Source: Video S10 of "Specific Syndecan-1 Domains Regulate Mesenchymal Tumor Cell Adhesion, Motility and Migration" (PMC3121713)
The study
The authors stably overexpress the cell-surface proteoglycan syndecan-1, full-length or truncated and fused to EGFP, in two human tumor cell lines (B6FS fibrosarcoma and STAV-AB malignant mesothelioma), and test adhesion, chemotaxis, random movement and wound closure.

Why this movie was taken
It is the representative random movement movie for STAV-AB cells carrying full-length syndecan-1/EGFP; companion movies show the EGFP-only control and the truncated constructs. Cells were seeded in a glass-bottom 12-well plate, kept 6 h at 37°C, then imaged under normal culture conditions on an inverted microscope with a 10× dry objective. Single greyscale panel that looks like transmitted light (contrast method not stated); no fluorescence colour is shown, so the EGFP tag is not visible as such. One image every 15 min over 16 h (65 photos stated; this file has 64 frames). No clock or scale bar is visible in the frames supplied.

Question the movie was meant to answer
How do individual cells move when not given a directional cue, in total path length and in net displacement from their starting point, compared with EGFP control cells?

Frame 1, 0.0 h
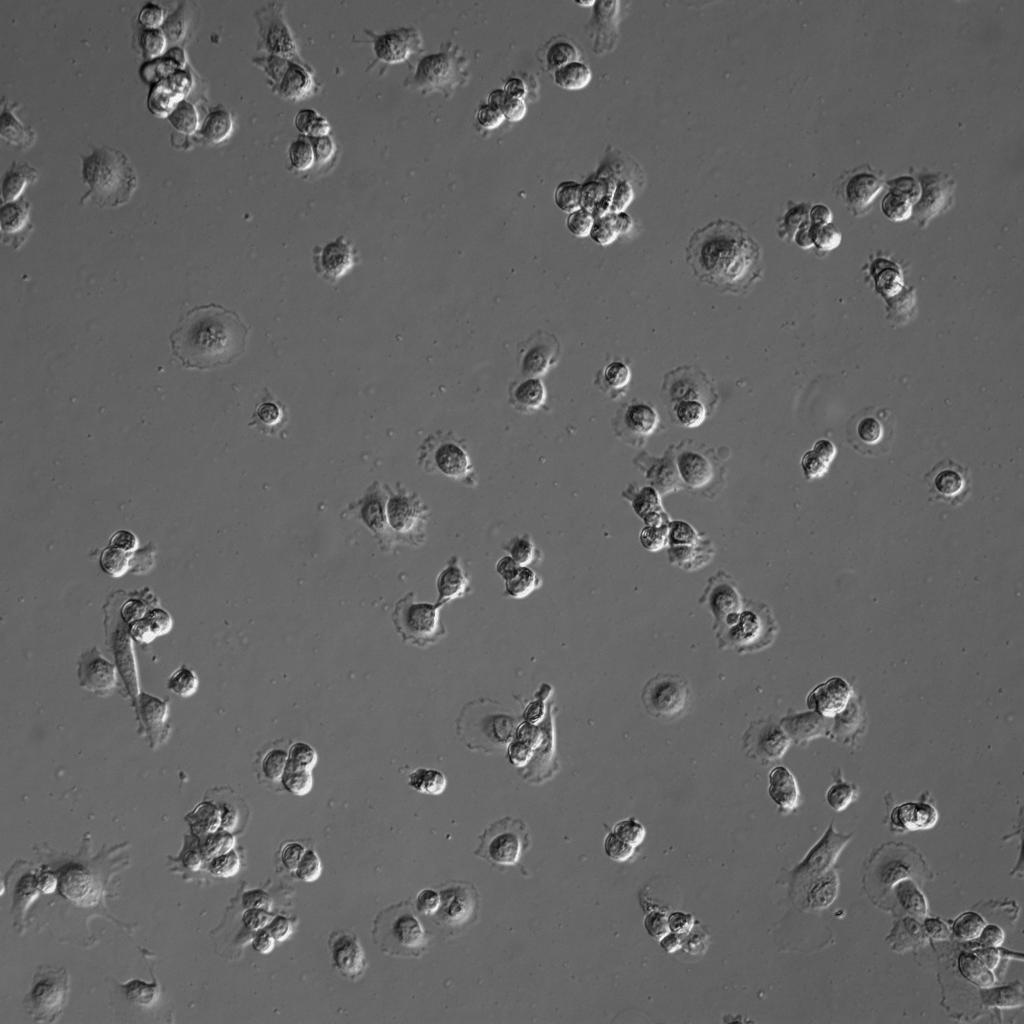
These are human malignant mesothelioma cells (STAV-AB) that stably overexpress full-length syndecan-1 fused to EGFP. Syndecan-1 is a transmembrane proteoglycan: its heparan sulfate chains bind matrix proteins and growth factors, while its short cytoplasmic tail connects to scaffold proteins and, indirectly, to actin. From other work, it cooperates with integrins in spreading and migration, so extra syndecan-1 could change how firmly cells grip, how they extend lamellipodia and how readily they release their rear. With no imposed gradient, each cell must polarise on its own, and the movie asks how far it travels and how far it ends from its start; the effect of syndecan-1 can be judged only against the EGFP control.

About six hours after seeding, the population is caught at mixed stages of attachment. Some cells have flattened, with a thin ruffled lamella all around the nucleus and no clear front, so they are adherent but not yet polarised. A few are elongated or send out spiky protrusions, whereas many remain round and refractile, often clumped on or beside spread neighbours. These clumps probably reflect incomplete dissociation or cell–cell adhesion; some round cells could be dividing or dying. One frame cannot show who is moving.

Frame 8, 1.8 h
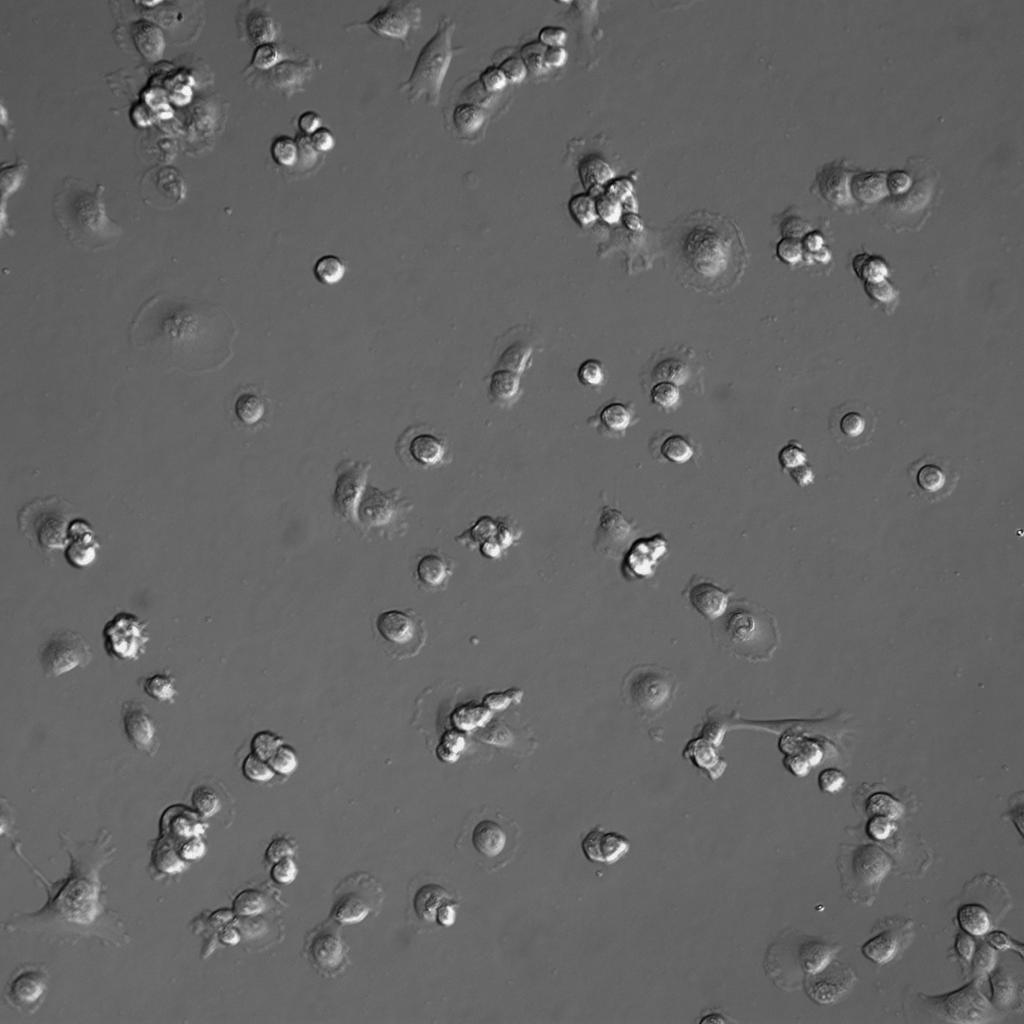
The cells are mostly remodelling their shape and contacts, with little net travel by isolated cells. Nearly all shift the same way by a similar amount, and specks on the substrate shift with them, so this is stage drift rather than migration. In the centre, one cell pulls away from its spread partner by 0.5 h, elongates with a trailing tail, then shortens the tail by 1.8 h: a cycle of protrusion, traction and rear release. The partner left behind becomes rounder. A thin tether between another pair is gone by 0.8 h, and both cells round up.

Several solitary cells with spiky margins also withdraw them, one becoming fully refractile, whereas another flat cell thins and widens. Adhesion is therefore still being renegotiated cell by cell, probably through shifting balance between actomyosin tension and integrin–syndecan grip. Meanwhile, a loose chain of cells compacts into a tight clump, two groups join into a row, and one cell is stretched between two clumps, suggesting that cell–cell adhesion and contractility compete with solitary movement. Prolonged rounding could also mean stress or death.

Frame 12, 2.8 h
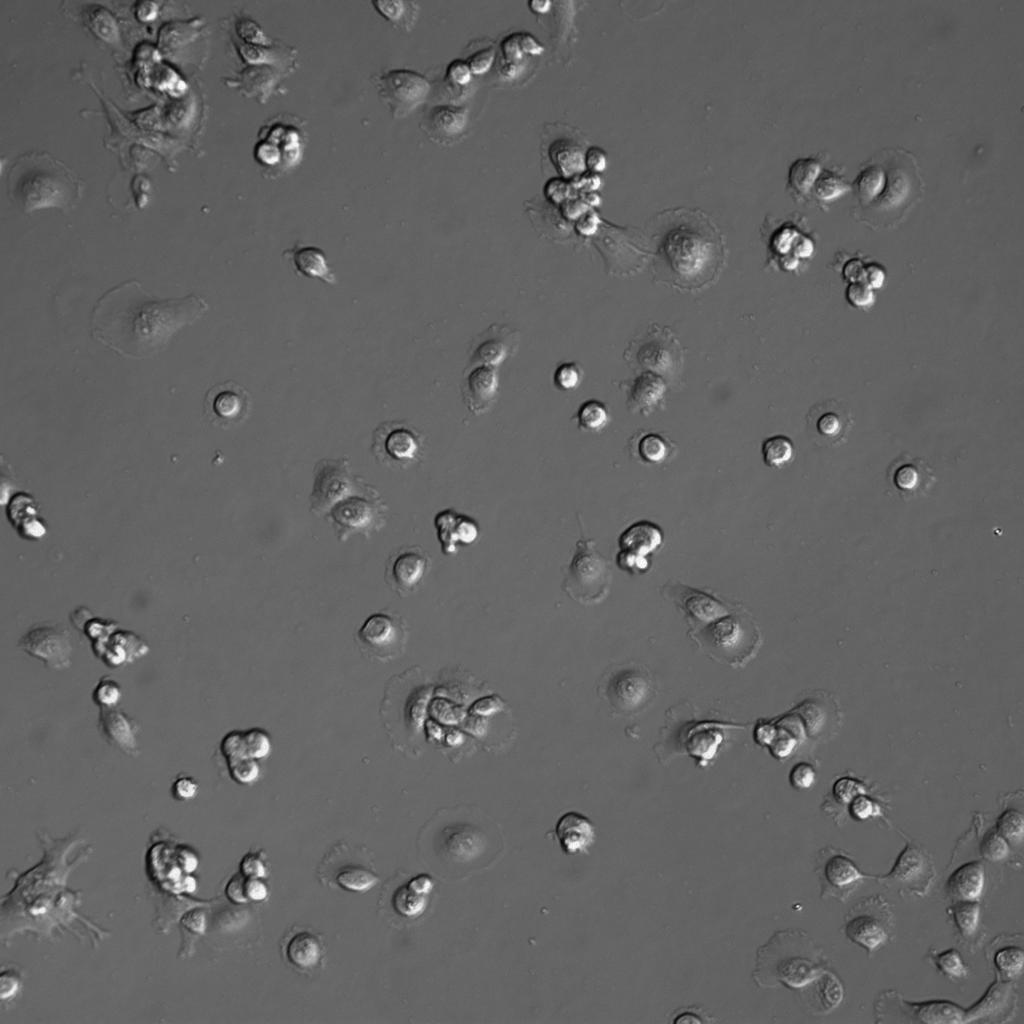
Adhesion is now shifting in both directions, and some spread cells are beginning to polarise. A large, disc-shaped solitary cell narrows on one side into a tail while keeping a broad lamella opposite, so contractility is probably concentrating at one end with actin assembly at the other. A fully round cell puts out spiky protrusions and elongates by 2.8 h, showing that rounding can be reversible and need not mean death. Another solitary cell flattens into a wide, thin disc but picks no front.

Groups rearrange too. One piled-up cluster sinks into a flatter island with a broad shared lamella, as if grip on the substrate is winning over cell–cell cohesion. Elsewhere a cell pulls off a clump, briefly tethered at 2.2 h, then rounds up alone by 2.5 h. The cell stretched between two clumps shortens and its bridge parts by 2.8 h. Many round cells with thin skirts merely follow the common drift, so net migration remains small.

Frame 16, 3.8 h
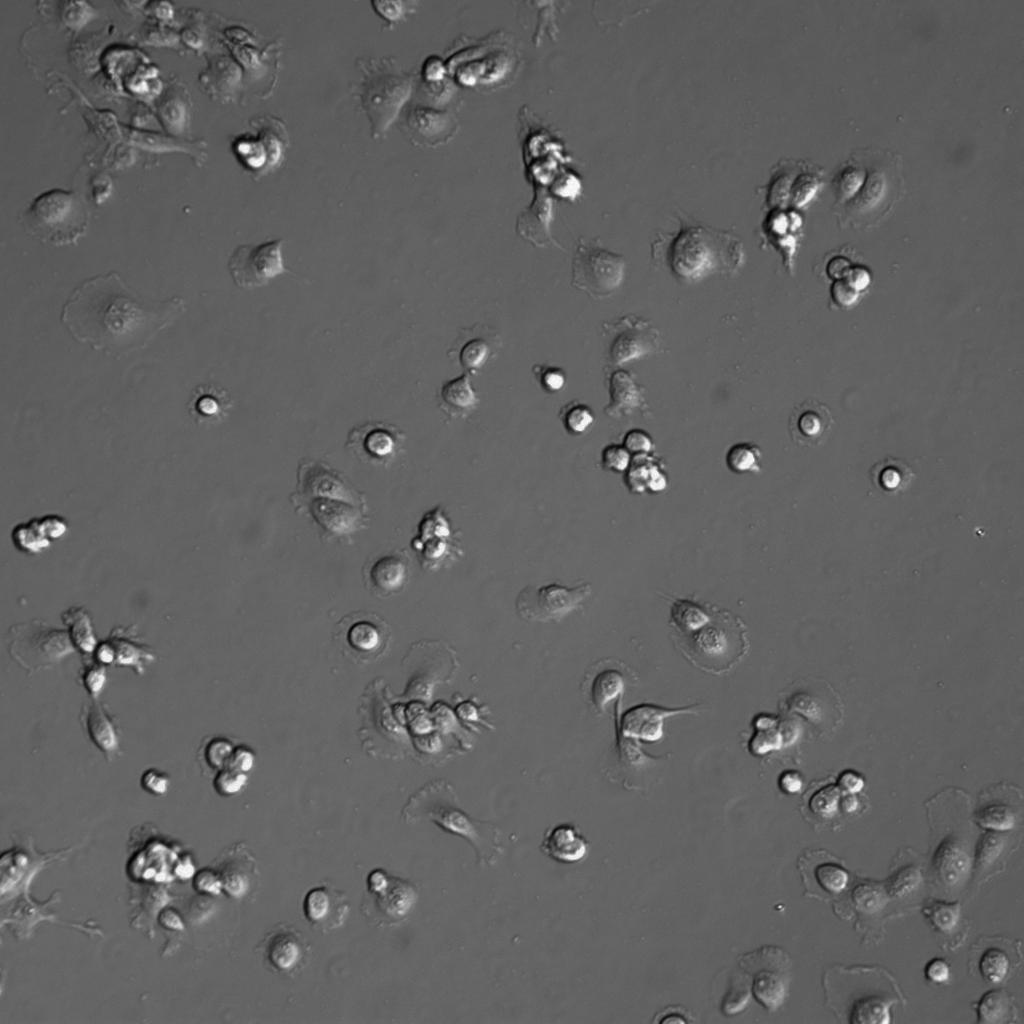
Several spread cells are now turning polarity into crawling. One compact cell in the upper left flattens, opens a lamella opposite its tapered rear and advances by roughly a cell length beyond the common drift. The solitary disc that had no front develops a ruffled lamella and tail by 3.5 h, after coming close to a neighbouring pair; contact may have biased its polarity. A tailed central cell swings its axis about a quarter turn, whereas the large tailed cell on the left barely travels, so a front-rear shape alone does not ensure displacement.

Contacts also reorganise: two pairs pull apart, one to a narrow link, probably because opposing traction is straining their adhesion. In the lower left, a piled clump opens into a chain of spreading cells.

A refractile clump stays nearly still until 3.5 h, then appears beside a distant round cell one frame later. It was probably loosely attached and passively carried, a jump that would inflate path length if tracked as migration.

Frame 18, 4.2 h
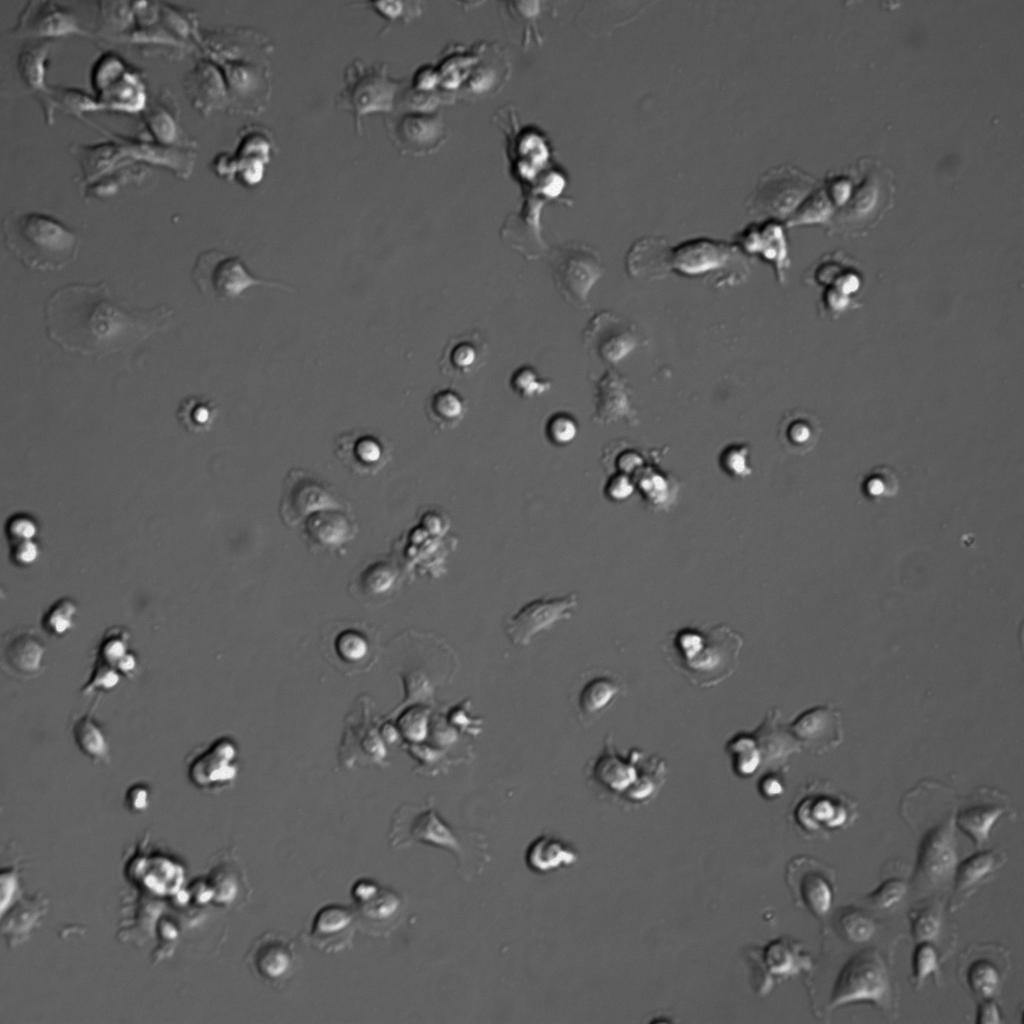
Polarity is now moving cell bodies, while contacts under tension are giving way. In the lower right, a cell with a broad lamella shifts its body into it between 4.0 and 4.2 h, leaving a concave rear: protrusion came first and contraction followed. The upper-left crawler keeps the same front and draws its rear into a long, thin tail, so its polarity persists, probably with slow rear release. A large spread cell instead narrows into a spindle with lamellae at both ends, one reaching a refractile clump; opposing fronts would limit its net displacement.

The narrow link noted earlier thins to a barely visible thread by 4.2 h and both partners round up; a focus change in that frame brightens all rounded cells, so their outline is the safer sign. A stretched, multi-armed cell below centre loses its long processes within one frame; its cluster compacts and one neighbour is left alone, consistent with elastic or actomyosin recoil after detachment. The lower-left chain also fragments, but two pairs in the upper right join into a row, so contact remains reversible. Many solitary round cells still only follow the drift.

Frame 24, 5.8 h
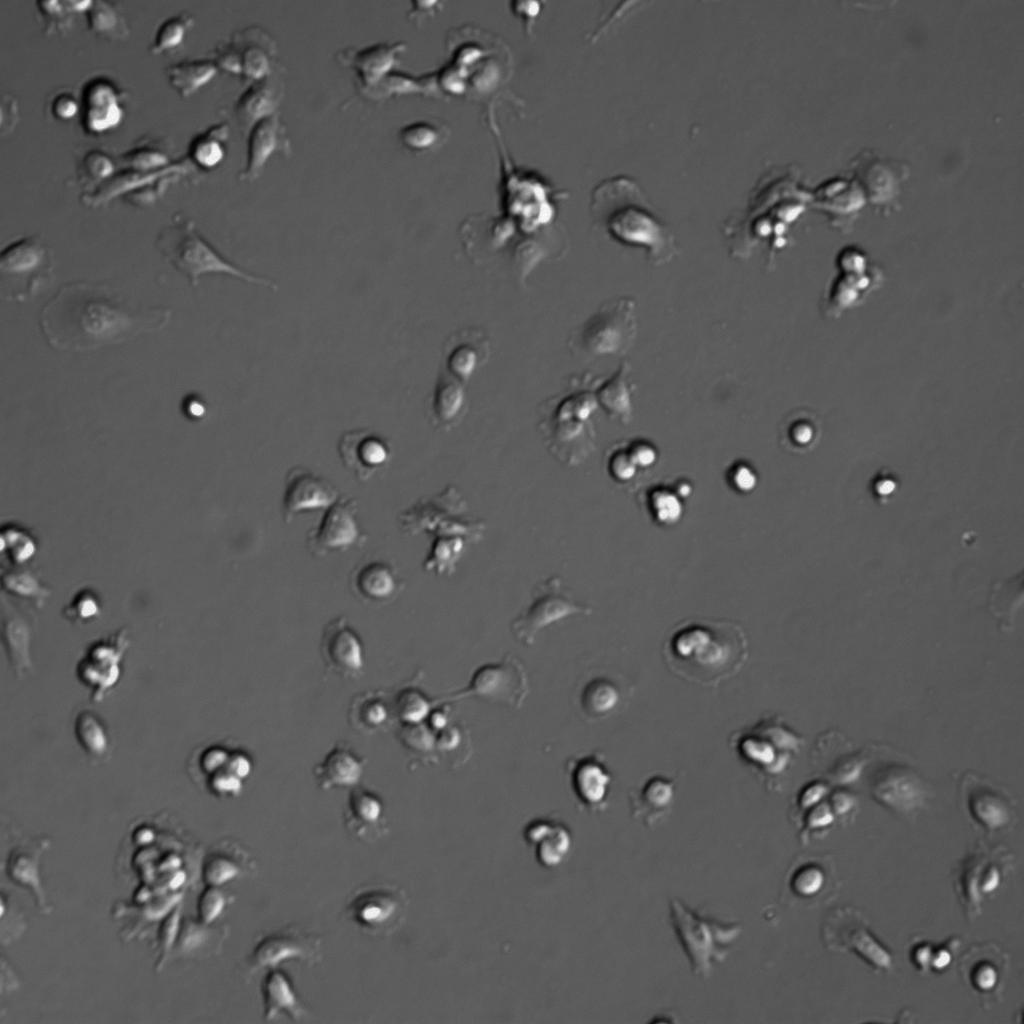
Front–rear polarity is now carrying some cells out of their contacts. The spindle cell with two fronts stretches toward its refractile clump at 4.5 h and is free by 4.8 h. It then rounds up, builds one broad lamella and keeps a short tail on the other side, so losing the opposing anchor probably let one front dominate. Below centre, a cell leaves its cluster from about 5.0 h, lamella first, still tethered by a long thin tail: traction at the front is outpacing rear release. The upper-left crawler advances only slightly, its tail still attached.

Proliferation probably contributes too. Right of centre, a cell beside a flat partner is a smooth sphere at 4.5 h and two joined bodies at 4.8 h, raising that group from two cells to three, which fits division.

Contact also forms: two round cells meet, join a spiky flat neighbour by 5.0 h and spread beside it, and the pair whose link had thinned draws together again by 5.2 h. In the lower right, neighbours link into an arc by 5.0 h that breaks into scattered cells by 5.8 h; a lower-left chain also forms, stretches and parts. Two isolated round cells lose their thin skirts. Common drift is negligible over this interval.

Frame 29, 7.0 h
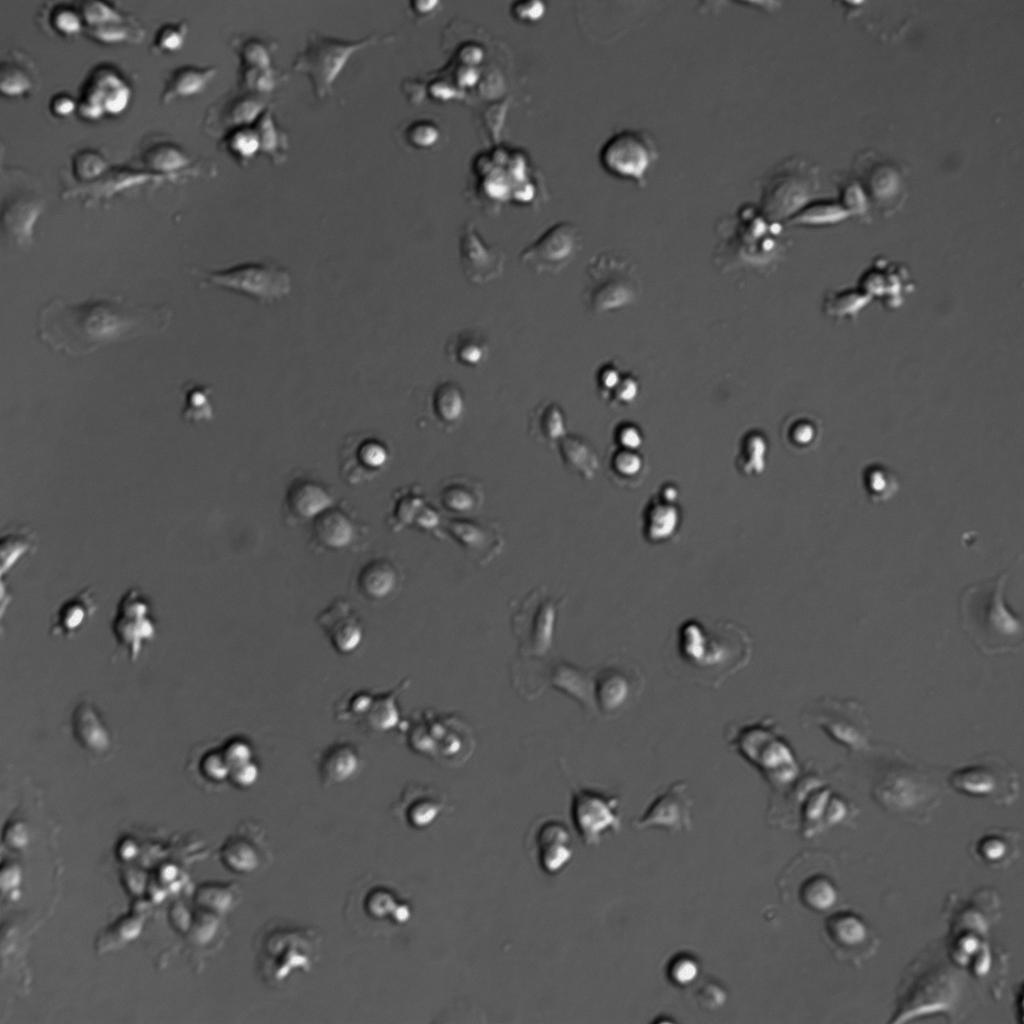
Polarity is proving easy to reverse or lose. The upper-left crawler, which I described as persistently polarised, turns around: its long tail becomes the new leading end between 6.5 and 6.8 h, and by 7.0 h its body has advanced along that line with the old front drawn into a tail. Reversal like this lengthens its path while cutting net displacement. The former two-fronted spindle cell follows its lamella forward until 6.5 h, then collapses into a large refractile ball by 6.8 h, probably through contractile de-adhesion or mitotic rounding; it has not divided by 7.0 h. Near the lower-left edge, by contrast, a smooth round cell at 6.5 h is two joined bodies at 6.8 h that begin to spread, probably a division.

Below centre, the tethered cell frees its tail by 6.0 h, rounds up, and crosses to a solitary neighbour, where it re-spreads. Two flat cells also leave the upper-central clump, by 6.2 and 7.0 h, while its refractile core stays together; strongly spreading cells may pull free more readily. The central cluster splits into a flat pair and a refractile pair. The large tailed cell on the left still hardly moves, so broad spreading does not ensure travel.

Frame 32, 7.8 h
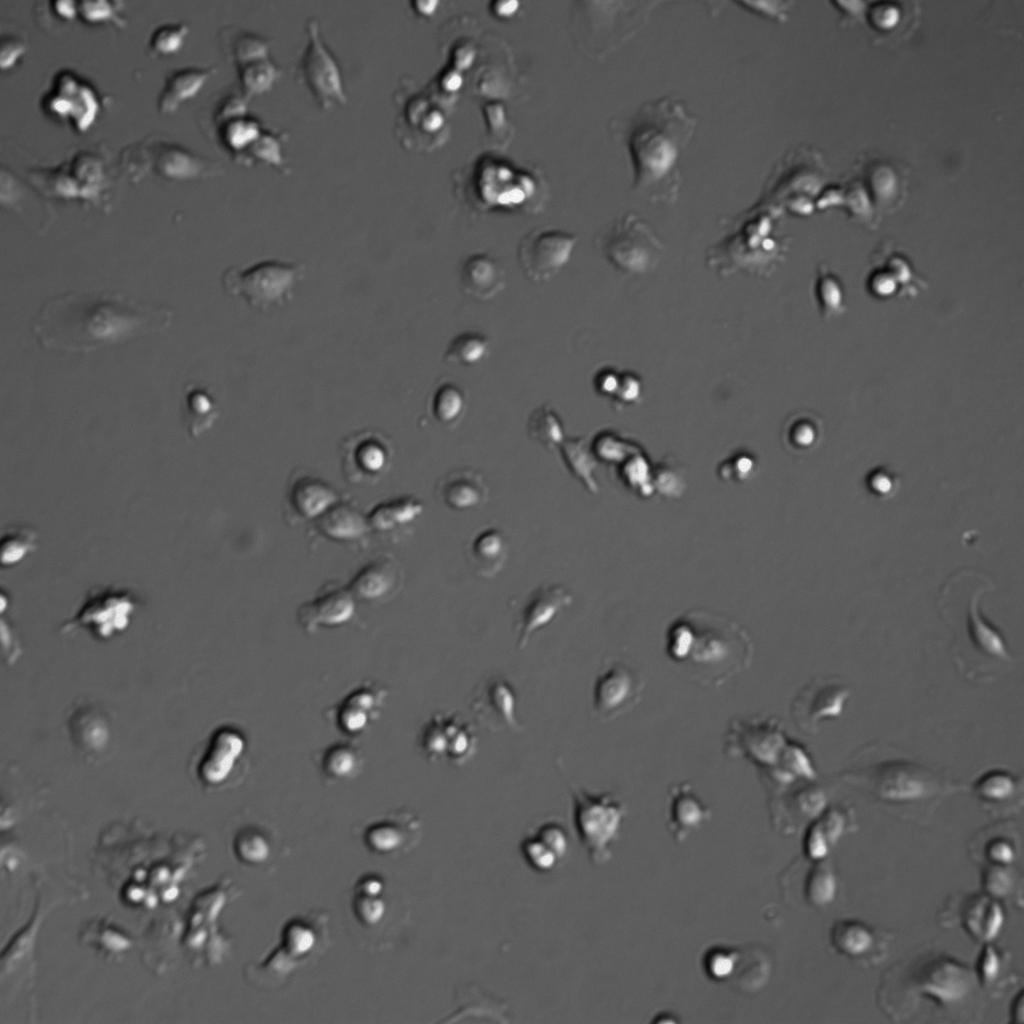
Adhesion is proving reversible, and cells are using it to leave some contacts and make others. The former two-fronted cell, a refractile ball at 7.0 h, puts out protrusions by 7.2 h and is broadly flat again by 7.5 h. Because it re-spreads as one cell, its rounding was probably contractile de-adhesion, which weakens my suggestion of mitosis.

The upper-left crawler withdraws its tail and becomes compact, with ruffles at the old tail end and around its margin. It barely advances, so its reversal did not lead to sustained travel.

Below centre, three flat cells sharing lamellae separate by 7.5 h. One then crawls a few cell widths away while its former partner, now round, stays put. An elongated cell also leaves a refractile clump on the right.

Elsewhere cohesion wins: two refractile groups on the left fuse between 7.2 and 7.5 h, and a nearby clump compacts into a rod, probably through cell–cell adhesion and cortical tension.

